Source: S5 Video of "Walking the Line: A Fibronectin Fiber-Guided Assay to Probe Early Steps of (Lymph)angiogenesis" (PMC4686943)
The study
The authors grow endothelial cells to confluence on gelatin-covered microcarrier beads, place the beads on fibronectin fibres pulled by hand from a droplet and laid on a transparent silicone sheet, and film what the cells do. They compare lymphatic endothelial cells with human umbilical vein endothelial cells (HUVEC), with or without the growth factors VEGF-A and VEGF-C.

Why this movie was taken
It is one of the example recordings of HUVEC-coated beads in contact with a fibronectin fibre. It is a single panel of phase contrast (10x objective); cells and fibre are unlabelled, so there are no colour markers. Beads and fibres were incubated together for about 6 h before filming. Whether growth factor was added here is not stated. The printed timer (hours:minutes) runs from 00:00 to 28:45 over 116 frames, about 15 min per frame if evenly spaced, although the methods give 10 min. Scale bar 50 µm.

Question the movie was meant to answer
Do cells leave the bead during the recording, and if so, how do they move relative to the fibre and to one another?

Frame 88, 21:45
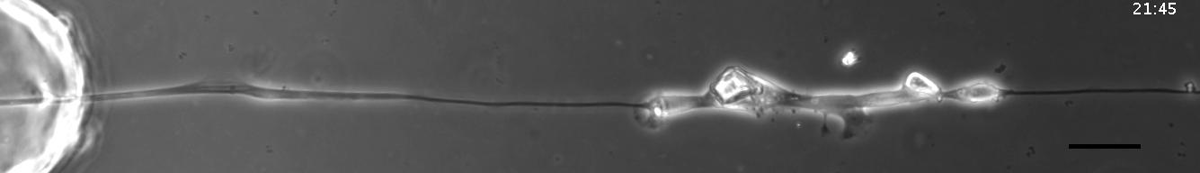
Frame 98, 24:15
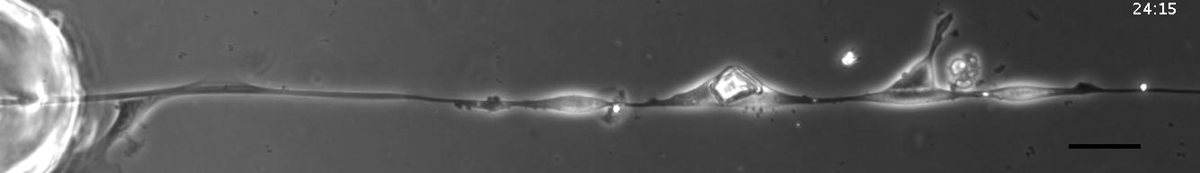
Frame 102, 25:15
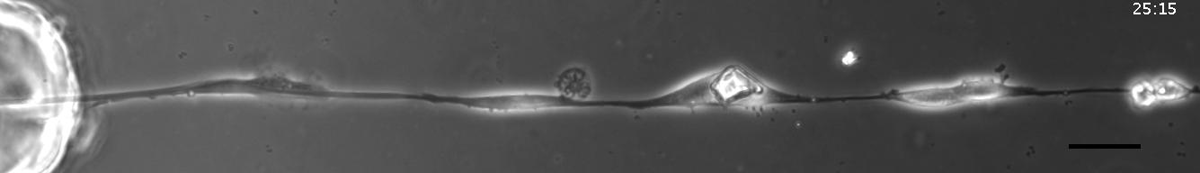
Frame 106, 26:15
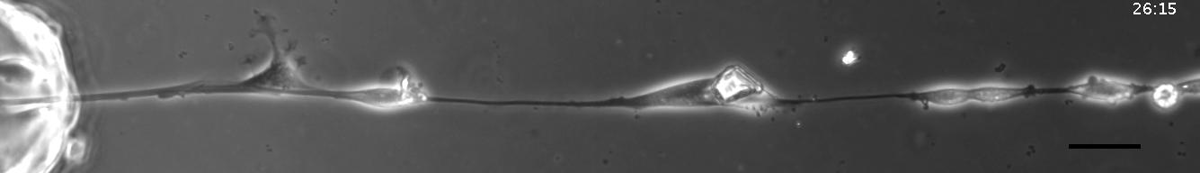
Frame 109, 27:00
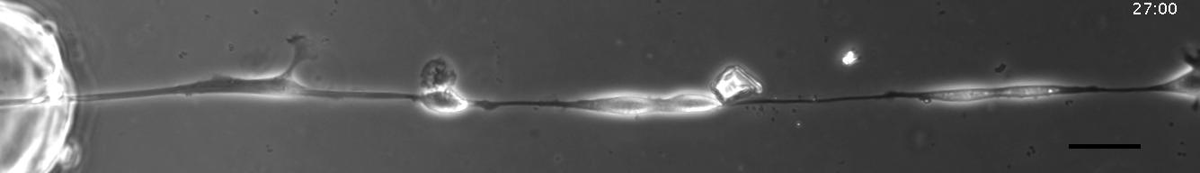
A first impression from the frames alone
Cargo changes ends of its carrier when the carrier reverses, so it trails again. Frames: while the carrier moves outward (18:30-21:15) the rounded body sits at its bead-facing end. After the reversal near the debris, the body lies on the outward side of a cell moving beadward (23:45-25:15). At 27:30, with outward movement resumed, it is again slightly on the bead side. Passive towing by a fixed attachment would leave the cargo at the same end, where it would become the front. Established: in many crawling cells, particles bound to the surface are carried rearward by retrograde cortical flow. Inference: the cargo may be held by surface receptors coupled to that flow, so its position would report carrier polarity. The main alternatives are that another cell in the crowd took the cargo over, or that the carrier crawled past a body stuck to the fibre.

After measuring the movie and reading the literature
Crawling cells shift a stuck body rearward
In a few films, blood-vessel cells crawling along a fibre overtook a round, dead-looking body stuck to them, so that in 6 of 8 episodes it ended up dragging behind; whether turning round makes one and the same cell do this is not proven.

What cannot be shown comes first: cells are unlabelled, so no reversal has a proven same carrier before and after, and nothing here tests the motor.

In S5 a HUVEC on a fibronectin fibre carries a granular sphere, probably a dead cell. Its position changes as the first reader said: 21.5±6.1 µm on the bead side during the outward run (f70-88), 22.8±7.2 µm on the outward side during the beadward run (f94-106). The exchange occurs at f90-93, when the sphere is almost still beside the debris and a cell body stretches past it. Another cell shares the debris, so a hand-over is possible. The second exchange is partial, -6.4 µm at f109-112, after which the carrier merges with neighbours.

The first reader missed that the sphere had begun on the leading side (+13.9 µm, f56-60) and slipped behind without any reversal. A wider and simpler statement fits better: loosely attached bodies tend to be overtaken and then towed. I counted eight episodes in four movies. Six ended with the body at the rear (two in S5, two in S8, one each in S3 and S4); one of the six has open carrier identity. Two were partial. Of four reversals with cargo, two gave a full exchange, one a partial one, and one none because the body already lay slightly on the future rear side.

Several measurements go against a strict rule. In S8 the body led for nearly 4 h, then stayed mid-cell or slightly ahead for about 3 h without reaching the rear; after the second turn it led for about 1.5 h; later the carrier lost it. In S9 a particle stayed put while cells passed. Slip was 0.2-0.6 µm/min, several times slower than the 2.8 µm/min of beads on fibroblasts. Reads were manual, unblinded, and chosen by eye.

Mechanism is inference. Backward movement in S4 favours pulling by the cell; the pause in S5 favours crawling past. Flow coupling, drag and hand-over are not separated. The claim covers HUVEC only: the one lymphatic movie opened had no cargo in the frames sampled.

The source passages and Figs 3, 6, 9 and S1 Fig show no cargo; other figures and supplements were judged by caption only. The nearest opened paper, PMC5299216, shows rearward bead transport without reversal or towing. I rate this a new case of a known kind, of modest interest.

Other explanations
1. Cell crawls past a held or dragged body and re-tows it at its rear. For: S5 f90-93 body almost still; S5 f70-74 moves 0.04 µm/min. Against as sole account: body advances while overtaken (S5 f56-65, S8 f6-21) and moves towards the carrier in S4. About 30%, counted inside the best explanation.
2. Hand-over in the crowd at S5 f88-94. For: at least two cells share the debris and one remains on it; S8 f63-65 shows a real hand-over. Against: order on the fibre favours the original carrier leaving first; S5 f106-109 occurs on one isolated cell, though that shift is partial. About 35-40% for that one event. S8 f50-53 is near the bead and also unlabelled; a swap there is less likely but not excluded.
3. No rule: the body ends anywhere on the cell, and towed examples are simply noticed. Eight episodes, chosen by eye and unblinded, cannot exclude this. About 15%.
4. Body glued to the fibre throughout: rejected, it travels hundreds of µm both ways.
5. Rigid attachment at one end: rejected by S5 f56-74; S8 f52-62 agrees if the carrier is the same.
6. Artefact: not supported in S5. S8 frame 7 is an exact copy of frame 1 and was excluded.

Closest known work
Nearest opened: PMC5299216: coated beads on fibroblast lamellipodia move rearward at 46.6±23.3 nm/s, as fast as actin. Same: a surface-bound object moves front to rear. Differs: 1 µm beads, lamellipodia, no reversal, no towing.
PMC6364505 (opened in part): Dictyostelium carry microparticles by loose adhesion. Differs: amoeba; passages read do not describe cargo changing ends.
Openings only: PMC12849310 (surface particles did not move on detached Dictyostelium despite cortical flow, which counts against assuming flow coupling); PMC2518865 (virus moves retrograde on protrusions); PMC8595366 (neutrophil reversal, no cargo mentioned).
What is left as new: a cell-sized body on an endothelial cell on a fibre, overtaken over hours and then towed; re-sorting after reversal is only suggested.

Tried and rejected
Tests the claim needs: (a) carrier identity by label: cannot be run on unlabelled phase contrast; enlarged frames did not settle it. (b) Actin or myosin marker and inhibition: cannot be run. (c) Finer time sampling: not available. (d) Independent tracking: Hough circles were unreliable near halos and no soma tracker was made, so reads stay manual and unblinded. (e) Repeat in other movies: run on 5; slip rates only for S5 and S8; S3, S4 and S8 f65-72 judged from frames. First S8 crops missed the fibre and were redone. Eight literature searches found no report of cargo changing ends on reversal; they match titles and abstracts only.

